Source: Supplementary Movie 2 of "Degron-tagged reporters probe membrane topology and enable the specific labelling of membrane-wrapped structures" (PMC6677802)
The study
The authors attach degrons (short motifs that recruit ubiquitin ligases) to fluorescent reporters in C. elegans embryos and mammalian cells, and test where the reporters stay and where they are lost, as a way to examine membranes in living cells.

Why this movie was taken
It tests a second degron, the C-terminal phosphodegrons (CTPD) of OMA-1. Early embryos of strain WEH434 express mCherry::PH(PLC1∂1)::CTPD, shown in cyan; the PH domain binds plasma membrane lipids. Left panel: untreated control. Right panel: tat-5(RNAi), knocking down a lipid flippase that affects vesicle budding from the plasma membrane. Two polar bodies, small cells from meiosis, initially lie at the anterior surface (anterior is probably left; the available description is cut off). Widefield fluorescence, several focal planes maximum-projected; stacks every 40 s. Each panel has its own clock, from 0 to about 26.9 min (left) and 29.9 min (right). Scale bars 10 µm.

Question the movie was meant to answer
How does the reporter's brightness change over time in different places in and around the embryo, and does this differ between control and tat-5(RNAi)?

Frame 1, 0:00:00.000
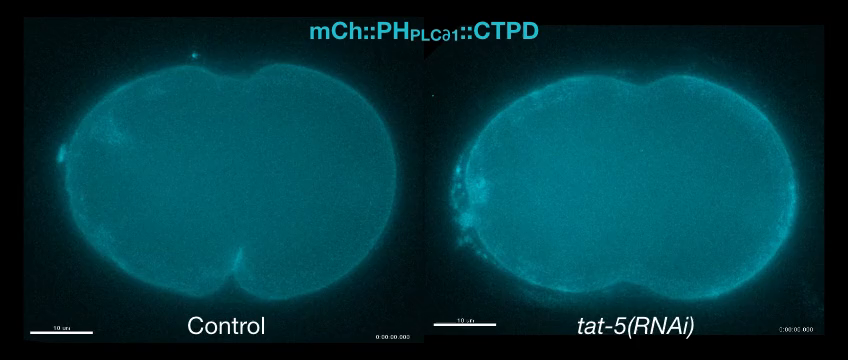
These are two one-cell C. elegans embryos in what is most likely pseudocleavage, a transient constriction that forms while the cell polarizes, before its first mitosis. The reporter's PH domain holds mCherry on the cytosolic face of the plasma membrane by binding PI(4,5)P2, while its CTPD makes it a conditional target. In other work, OMA-1 is phosphorylated by kinases including MBK-2 and GSK-3 around the first division, and then destroyed. Reporter still connected to the embryo's cytosol should therefore be lost, whereas reporter sealed inside polar bodies or released vesicles may escape. TAT-5 normally maintains phosphatidylethanolamine asymmetry and restrains outward budding, so its knockdown should shed more membrane and test that protection.

Degradation has not yet visibly cleared the reporter: both embryos have a diffuse cytoplasmic signal and a slightly brighter cortex. The control furrow cuts in mainly from one side, its folded membrane bright, while the tat-5(RNAi) furrow is still shallow. The control's anterior cortex also carries bright patches; in other work, PH-labelled patches there during polarization are clustered filopodia, brighter because membrane is folded (PMC6679585). A small bright body outside the control's anterior pole is probably the first polar body. The tat-5(RNAi) embryo instead has a cluster of bright puncta and patches at and outside its anterior edge, probably shed vesicles together with polar-body membrane. This embryo also starts brighter, so each should be compared with its own baseline.

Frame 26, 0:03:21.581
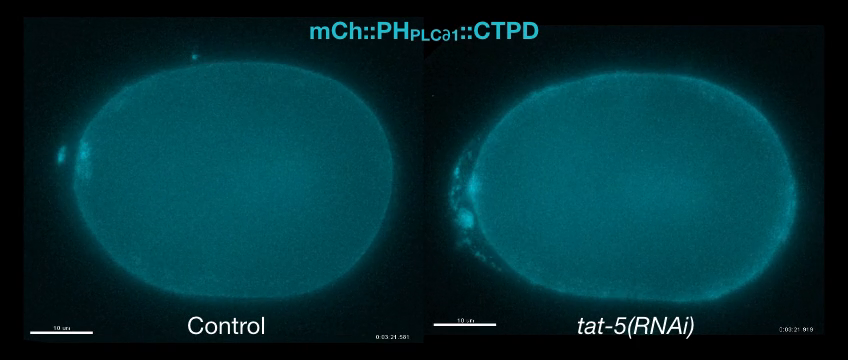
Both embryos relax their transient furrow and become a single rounded cell again, as expected of pseudocleavage before the first mitosis. In the control, the furrow cuts in from opposite sides, stays deep until about 2 min, then disappears within roughly 80 s. The tat-5(RNAi) furrow is shallower but regresses similarly. In other work, pseudocleavage accompanies actomyosin flow toward the anterior during polarization, and filopodia collect in the anterior at this stage (PMC6679585). That flow probably carries the bright membrane patch along the control cortex to the anterior pole; the patch is probably mostly such protrusions, although the second polar body could lie among them.

As the embryos round up, their anterior surfaces draw back, leaving the control's outer polar body and the mutant's puncta and a rounded body separate from the embryo. The tat-5(RNAi) cytoplasm dims by about 15% while this outside material stays bright, perhaps early degradation, though bleaching or relaxation of folded membrane could contribute. The control cytoplasm dims by about 10%.

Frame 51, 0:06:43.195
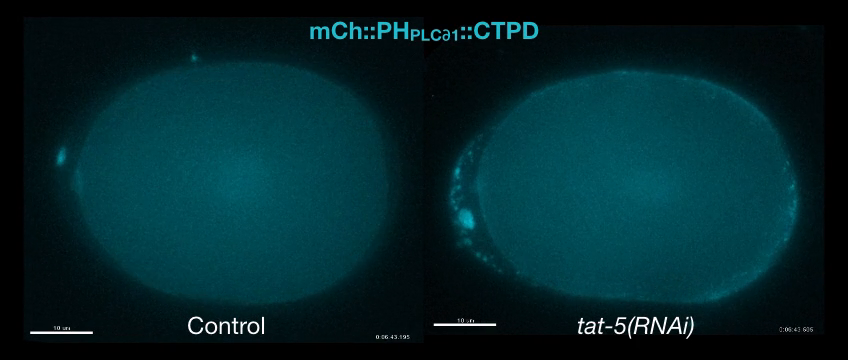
Both embryos are now losing reporter that is connected to their cytosol, while reporter outside survives. Interior and cortical signal fade gradually, and the control's cortical outline almost disappears, yet its outer polar body stays bright. In the tat-5(RNAi) embryo, the rounded body and anterior puncta also persist. Because neighbouring compartments share the illumination, bleaching alone is an unlikely cause; CTPD-driven proteasomal destruction fits better, although loss of PH binding could add to the cortical fading.

A diffuse brighter zone shifts from the posterior half to the centre by about 5 min, then dims in both embryos. It probably marks the joined pronuclei centring and then the forming spindle, putting the loss near the first mitosis.

The control's anterior patch disperses, favouring transient protrusions over a polar body for most of it. As tat-5(RNAi) cortical signal falls, discrete puncta stand out along the posterior edge, probably vesicles already shed and therefore protected.

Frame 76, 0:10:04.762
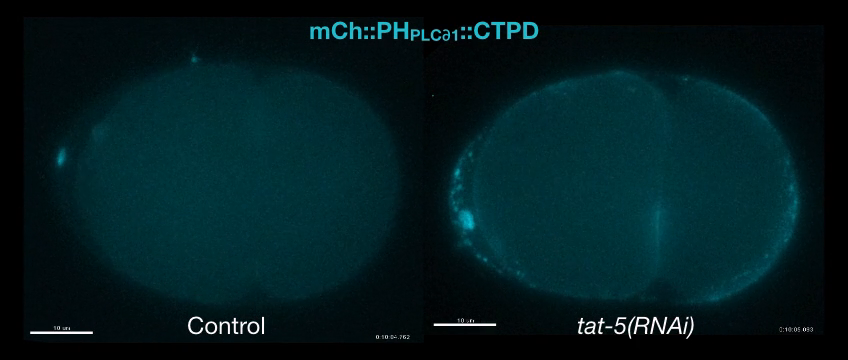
Both embryos now enter the first cytokinesis during their steepest reporter loss: cytoplasmic signal falls by about 40% in each over this interval. The diffuse central zone fades by about 8 min and furrows follow, first evident in tat-5(RNAi) near 8:44, consistent with the spindle passing through anaphase. The tat-5(RNAi) furrow advances mainly from one side, and by 10:05 a boundary spans the embryo between the larger anterior AB and smaller posterior P1. The control shows faint notches on opposite sides and only a hint of a boundary between them. Its cytoplasm is nearly as bright as the mutant's, so lack of reporter alone does not explain the difference; its furrow may be slightly later.

The tat-5(RNAi) boundary is brightest along the side that ingressed first. Two apposed membranes with residual reporter would double the signal there, but protected vesicles trapped between the cells could also contribute; in other work, loss of TAT-5 activity causes such accumulation. The control's outer polar body and the mutant's anterior body and anterior and posterior puncta stay bright.

A dim rounded body sits between the control embryo and its outer polar body and glides along the anterior surface after about 9:20, holding its signal while the cytoplasm fades. The second polar body is the likely candidate: in other work it is mobile in the layer beneath the permeability barrier, whereas the first is fixed in the eggshell (PMC5603424).

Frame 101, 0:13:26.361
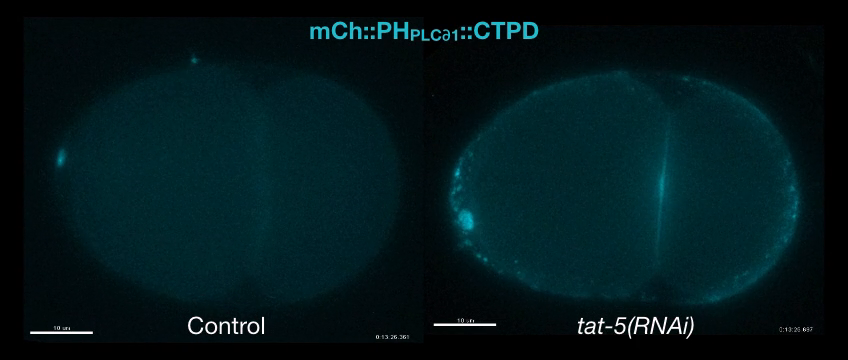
Both embryos complete the AB–P1 division while their cytoplasmic reporter falls to about a third of its starting level, but only tat-5(RNAi) builds a strong signal between the daughters. Its contact brightens mostly between 10:05 and 10:45, as the boundary spreads from the side that ingressed first, then stays bright, strongest near the middle. The control contact is only a faint, broad band, several times weaker above its surroundings.

Both divisions pair two membranes, and the two cytoplasms differ by only about a fifth, so neither doubling nor this embryo's higher starting signal explains the gap well. This strengthens the idea that tat-5(RNAi) vesicles, shed and shielded from proteasomes, are trapped between AB and P1. Individual vesicles are not resolved, and midbody membrane, particularly at the bright middle, or a more edge-on contact could contribute.

The anterior surface of each embryo moves back out toward the outside material, probably as AB fills the shell. The control's outer polar body and the mutant's anterior body and puncta remain bright. The control's dim rounded body, the presumed second polar body, keeps its signal until 11:25 and is lost from view by 12:06. So abrupt a loss, after holding steady while the cytoplasm faded, suggests that the mobile body moved out of focus rather than being degraded.

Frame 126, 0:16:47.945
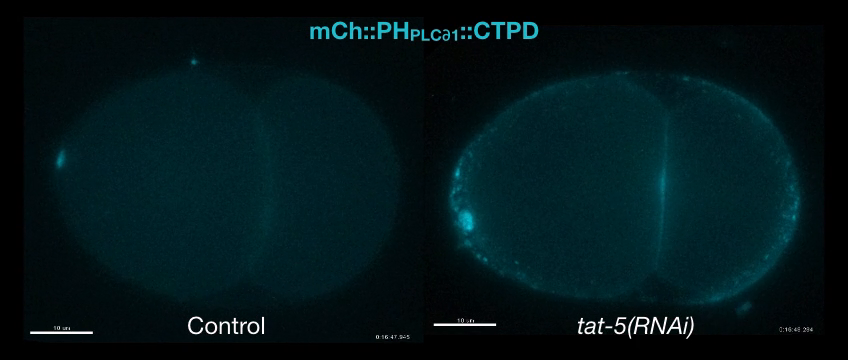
Both embryos sit in the two-cell stage between divisions, and the reporter pattern barely changes. The control's AB and P1 cytoplasm dims only slightly, levelling off near a third of its starting signal, so the rapid phase of degradation is over; what remains could be residual reporter, autofluorescence or both. The faint control contact bows more clearly into P1, consistent with higher pressure or cortical tension in AB, but it gains little signal.

The tat-5(RNAi) contact stays far brighter than the control's, strongest near its middle, and slips by about a sixth only near the end, while the surrounding cytoplasm remains dim. A midbody alone would hardly light most of the contact. This persistence fits vesicles trapped between the cells, where proteasomes cannot reach their reporter, although single vesicles are still unresolved and edge-on viewing could enhance the line.

The control's outer polar body, the mutant's anterior body and the puncta around both its poles also hold their signal. Their stability under repeated imaging further weakens bleaching as the main cause of the cytoplasmic loss.

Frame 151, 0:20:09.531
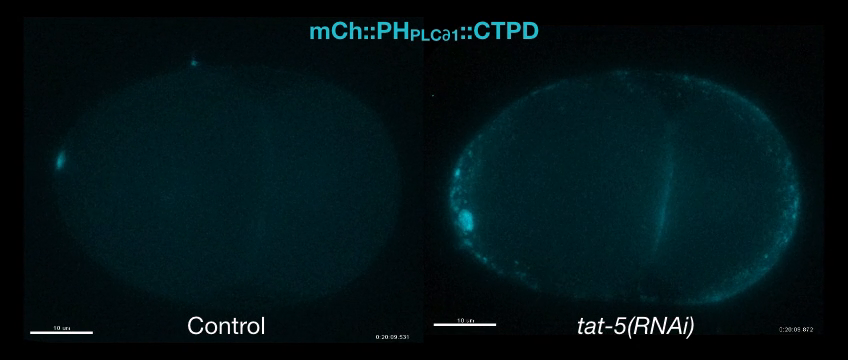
The two-cell embryos resume losing reporter where it is accessible, AB before P1, and the tat-5(RNAi) contact dims too. Control AB signal falls by about a fifth and P1 by only about a tenth; the mutant's AB also dims more than its P1. Degradation may continue as AB approaches mitosis, although rounding and thickness could change the projected signal.

The tat-5(RNAi) contact loses roughly a third of its brightness by 19:30, fastest before about 18:10, along its length and most sharply at its bright middle. The anterior body and the puncta around the poles hold their signal, so bleaching alone is unlikely. This qualifies the trapped-vesicle reading: some contact signal may have been reporter on the AB and P1 membranes or midbody, still open to degradation. Vesicles could also have spread or been taken up by the cells, or the contact may have turned from edge-on. A distinct line remains, compatible with a protected pool.

That line also tilts and shortens, most clearly after 19:29, probably as AB and P1 change shape near AB's mitosis, but no new furrow is visible. The control contact weakens yet is still faintly traceable, many times dimmer than the mutant's, implying little protected reporter there. Its outer polar body stays bright.

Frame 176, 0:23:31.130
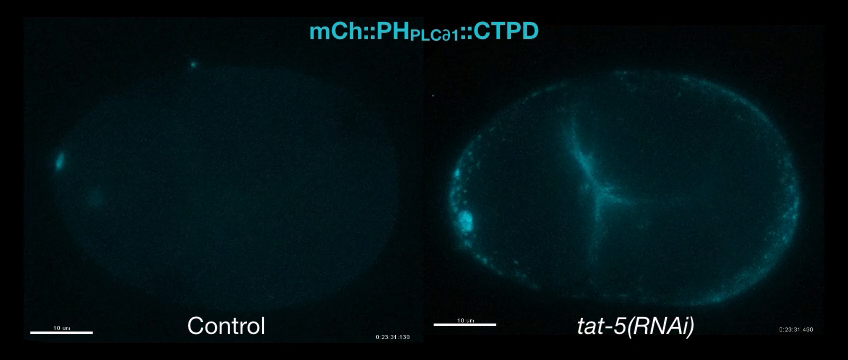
AB divides in the tat-5(RNAi) embryo, making a three-cell stage, and material outside the cells appears to follow its furrow inward. The AB–P1 contact swings oblique, then bends. Meanwhile, signal gathers at AB's outer surface from about 20:50, moves inward as a V-shaped furrow, and joins the old contact by about 22:50. The resulting three-armed junction separates two AB daughters, probably ABa and ABp, from undivided P1.

The new arm is bright although the cytoplasm holds little reporter, so fresh membrane alone is an unlikely source. The furrow probably sweeps in protected vesicles from beneath the eggshell, although doubled, PI(4,5)P2-rich furrow membrane could contribute. The brightened, uneven junction makes vesicle spreading or a change of angle likelier than degradation for part of the contact's earlier dimming.

The control probably divides AB too: its AB–P1 contact fades from view near 20:50, and faint indentations appear at AB's surface by about 22:10–22:50, without any bright furrow. Cytoplasmic signal drops by about a further third in control, with AB briefly dimmer than P1. A dim rounded body reappears near 21:30 within AB's outline and drifts toward the anterior pole. It stands nearly as far above its surroundings as the body seen at 11:25, although the cytoplasm has halved, so the same protected second polar body has probably come back into focus.

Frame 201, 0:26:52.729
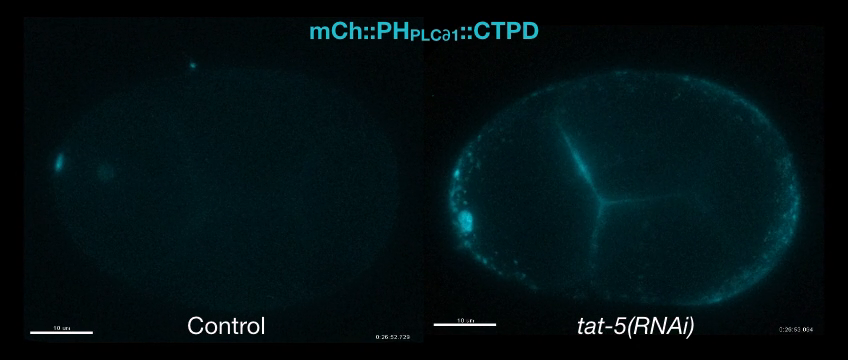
P1 divides, taking the tat-5(RNAi) embryo to four cells, while its contacts settle into thin, nearly straight interfaces. From about 24:10 the posterior end of the old AB–P1 contact splits into two faint arms that persist, marking the new boundary between P1's daughters, EMS and P2, and P2's contact with ABp. The long middle contact therefore now separates ABp from EMS. These new arms are much fainter than the ABa–ABp contact, so this division has probably gathered few vesicles so far. The ragged anterior junction smooths mainly between 23:31 and 24:52, probably as the AB furrow finishes closing and adhesion and cortical tension flatten the membranes. The ABa–ABp contact keeps a bright central stretch above dark cytoplasm; trapped vesicles still fit best, although residual midbody membrane could explain part of it.

The control reaches the same arrangement: very faint contacts emerge by about 26:10, one set bounding an anterior cell, another bounding a posterior one. Its contacts thus exist but hold almost no reporter, unlike the mutant's.

The control's dim rounded body moves inward from the anterior edge and holds its signal. It is probably the second polar body; in other work AB daughters engulf it about 5 min after the four-cell stage begins (PMC11581207), but this projection cannot show whether it is inside a cell. The outer polar body and the mutant's peripheral puncta remain bright, consistent with continued protection.

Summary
The PH domain tethers mCherry to PI(4,5)P2 on the inner face of the plasma membrane, and the CTPD should mark accessible reporter for ubiquitination and proteasomal destruction around the first mitosis. Both one-cell embryos start with cytoplasmic and cortical reporter, and relax a pseudocleavage furrow by about 3 min. Accessible reporter fades progressively, most steeply from about 6 to 11 min, through the presumed first mitosis and AB–P1 cytokinesis. About a third of the cytoplasmic signal remains at 13–17 min; it falls again during AB's mitosis, to under a fifth by 27 min. The control's outer polar body stays bright throughout, as do the anterior body and peripheral puncta in tat-5(RNAi), probably because membranes seal their reporter away from proteasomes. Only tat-5(RNAi) builds a bright AB–P1 contact, from about 10:05. It dims from about 16–17 min, then joins a bright AB furrow at 20:50–22:50. P1 divides from about 24:10, giving four cells. This fits shed vesicles collecting between cells. The control also reaches four cells, but its contacts are barely traceable.

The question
The movie answers partly. The spatial difference is clear: in both embryos, cytoplasmic and cortical signal falls by about two-thirds between 0:00 and 13:26, while outside bodies persist to 26:53. The control thus keeps mainly its outer polar body plus a dim rounded body, and its cell contact, always faint, is lost after 20:09. The tat-5(RNAi) embryo also retains anterior and posterior puncta and bright contacts, at 13:26, 20:09 and 26:53, although its cytoplasm is only slightly brighter than the control's. Persistence beside fading cytoplasm argues against bleaching alone. However, this is one embryo per condition with unequal starting brightness and possibly different display scaling, no degron-free or proteasome-inhibited control, and unresolved vesicles at the contacts, so protection by membrane topology is inferred.

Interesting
First, the control's dim rounded body glides along the anterior surface, disappears at about 12 min, reappears at 21:30 and lies inside the anterior outline by 26:53. Its contrast is largely preserved while the cytoplasm fades by more than half, and in other work the second polar body is mobile whereas the first is fixed in the eggshell (PMC5603424), so it is probably a second protected polar body. Confidence is moderate; whether it is engulfed is open. A histone marker with optical sectioning would test this, and tat-5(RNAi), which blocks its uptake in other work (PMC7385141), offers a comparison.

Second, the tat-5(RNAi) contact dims, then the junction brightens as AB divides. The furrow may sweep extracellular vesicles inward and redistribute them; confidence is moderate, since contact angle also changes and part of the dimming may be degradation of accessible membrane or midbody reporter. Sectioned imaging with a degradation-resistant membrane marker, plus electron microscopy, would separate vesicles from doubled membrane.

Third, a diffuse brighter zone centres by about 5–7 min and fades by about 8 min in both embryos. Reporter may enrich around the pronuclei or spindle before its loss, or the zone may simply be thicker, yolk-poor cytoplasm. Confidence is low; tubulin and histone markers, with untagged mCherry for comparison, would test it.

